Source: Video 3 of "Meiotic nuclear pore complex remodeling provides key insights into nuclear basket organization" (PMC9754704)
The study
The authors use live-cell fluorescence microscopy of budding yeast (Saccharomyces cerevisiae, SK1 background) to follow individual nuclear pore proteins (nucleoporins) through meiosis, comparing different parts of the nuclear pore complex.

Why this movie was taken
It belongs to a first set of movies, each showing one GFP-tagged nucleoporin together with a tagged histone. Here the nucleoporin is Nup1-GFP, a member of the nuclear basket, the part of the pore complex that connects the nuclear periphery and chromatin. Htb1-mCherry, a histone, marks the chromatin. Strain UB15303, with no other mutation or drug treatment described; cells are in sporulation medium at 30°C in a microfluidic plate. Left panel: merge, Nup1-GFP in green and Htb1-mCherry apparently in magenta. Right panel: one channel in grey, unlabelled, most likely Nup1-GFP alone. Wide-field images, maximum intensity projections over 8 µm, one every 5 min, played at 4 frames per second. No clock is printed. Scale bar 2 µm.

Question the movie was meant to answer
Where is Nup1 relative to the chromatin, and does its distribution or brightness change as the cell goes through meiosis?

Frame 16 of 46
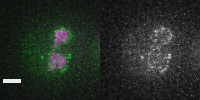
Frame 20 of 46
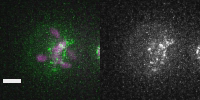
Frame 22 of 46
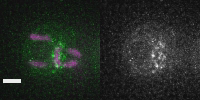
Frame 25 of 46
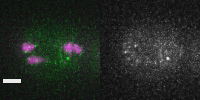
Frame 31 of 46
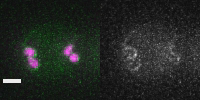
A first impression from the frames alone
Nup1 empties from the abandoned remnant while it appears at gamete nuclei. Seen: most Nup1 stays central while chromatin leaves (frames 20-22). The remnant then fades (24-25) and no cluster is left at 26. An Nup1 arc is already near a far-pair nucleus at 24, and foci or rings surround the far pair at 26-28. Known: core nucleoporins stay in the discarded remnant, and basket proteins including Nup1 return (PMC6711709). Inference: the basket comes off abandoned pores and rebinds gamete envelopes, a partial, stage-specific pore disassembly. New synthesis is not excluded.

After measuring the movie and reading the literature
Pore basket protein leaves discarded pores for gametes
In one yeast cell making four gamete nuclei, most of the pore basket protein Nup1 fades from the discarded heap of old pores within about 10 minutes while it brightens around the new nuclei, as the authors had already reported and shown for this same cell.

In yeast gamete formation four chromatin sets leave the old nucleus and most core pores stay in a discarded compartment, the GUNC. The first reader saw the basket protein Nup1 fade from that remnant and appear around gamete nuclei. Whether the same molecules move was not tested in this movie, and the paper tested it for Nup2, not Nup1.

The pixels agree in this one cell. Remnant excess falls from +68 display units at frame 20 to +49 at 24, +27 at 25 and +13 at 26, while gamete zones rise from +15 (frames 21-22) to +20, +24 and +27. The remnant's share of the two pools drops from 0.58 to 0.20 in 10 min. The arc at frame 24 is above noise in one far nucleus (95th percentile +50 against +15±5), but the near pair is as bright. Whole-panel signal barely changes, so bleaching is not the cause.

Some measurements limit the claim. The remnant plateaus at a share of 0.15-0.20 instead of zero. Gametes gain only 53% of what the remnant loses from frame 24 to 26. These are maximum projections on a display scale, so the sums are not a mass balance.

The same change appears in 3 of 3 other wild-type basket movies: Nup60 and Nup2 measured, Mlp1 by eye. In the one core movie, Pom34 stays bright in its remnant for 60 min. Its share does slip from 0.80 to 0.61 as gamete signal rises, so the contrast is one of degree.

The best explanation is detachment from sequestered pores and re-docking at gamete envelopes. The movie shows loss and gain. The paper adds that Nup1 leaves Pom34-marked remnants when Nup60 or Mlp1 is tethered, that tethering Nup60 holds Nup60 and Nup2 in the GUNC, and that old Nup2 returns. A referee raised new synthesis and was answered with Nup2. For Nup1 the source remains inferred.

None of this is new. King et al. 2019 (PMC6711709) reported Nup1 return in the same strain. The source paper states it, and Fig S1C shows this exact cell with 90 min marked as near complete return. Its model calls this full detachment, so 'partial' fits only meiosis I. The suggested test of Nup1's helix was done without effect; loss of Nup60's helix is what leaves Nup1 barely detectable at gamete nuclei.

Verdict: real, correctly read in the main, and already reported. What is left is a rough 5-min time course in one cell and the missing old-versus-new labelling of Nup1.

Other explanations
(1) Nup1 is degraded in the remnant and new Nup1 fills gamete envelopes. For: gametes gain only 53% of remnant loss and the summed signal falls 20%; RITE not done on Nup1. Against: 10-min switch; old Nup2 returns by RITE; the authors place GUNC degradation hours later. About 7% as main source; a minor share is not excluded. (2) Intact pores move from remnant to gametes. For: Pom34 also loses remnant share (0.80 to 0.61) and gains at gametes. Against: most Pom34 stays in V5 and Nup2 separates from Pom34 by SIM (Fig 2A). About 2% as main cause. (3) Bleaching, focus or display artefact. Against: opposite changes in the same frames, full-depth projection, slow whole-panel decline, and a persistent remnant in V5 at the same GFP exposure (Table S4). About 1%. (4) The remnant disperses below detection. Does not explain gamete gain; the Pom34 remnant breaks into bright pieces.

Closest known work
PMC9754704 (source, opened): same strain, same cell, same conclusion, plus tethering and Nup2 RITE. PMC6711709 (King et al. 2019, opened by passages): Figure 3 supplement 6, 'The nuclear basket nucleoporins Nup1 and Nup60 return to dividing nuclei during and after anaphase II', Nup1-GFP in the same strain UB15303; phenotypes held in all tetrads examined (n ≥ 25 per nucleoporin); return largely within 30 min. Left as new: only a rough 5-min time course in one cell. PMC7529410 (ESCRT-III and pore sequestration; opening of abstract only, not opened).

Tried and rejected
Bleaching, focus, saturation and repeated frames as causes: rejected, with possible clipping of a few pixels noted. Far pair before near pair: not supported. Complete emptying: not shown, about 15-20% share remains. Mass balance: unsafe on 8-bit projections, and does not close. Helix-dependence of Nup1 as an untested idea: already tested, no effect. Mlp1 (V4) and V9 were judged by eye and not measured. Four searches surfaced no further paper on Nup1 in meiosis II.

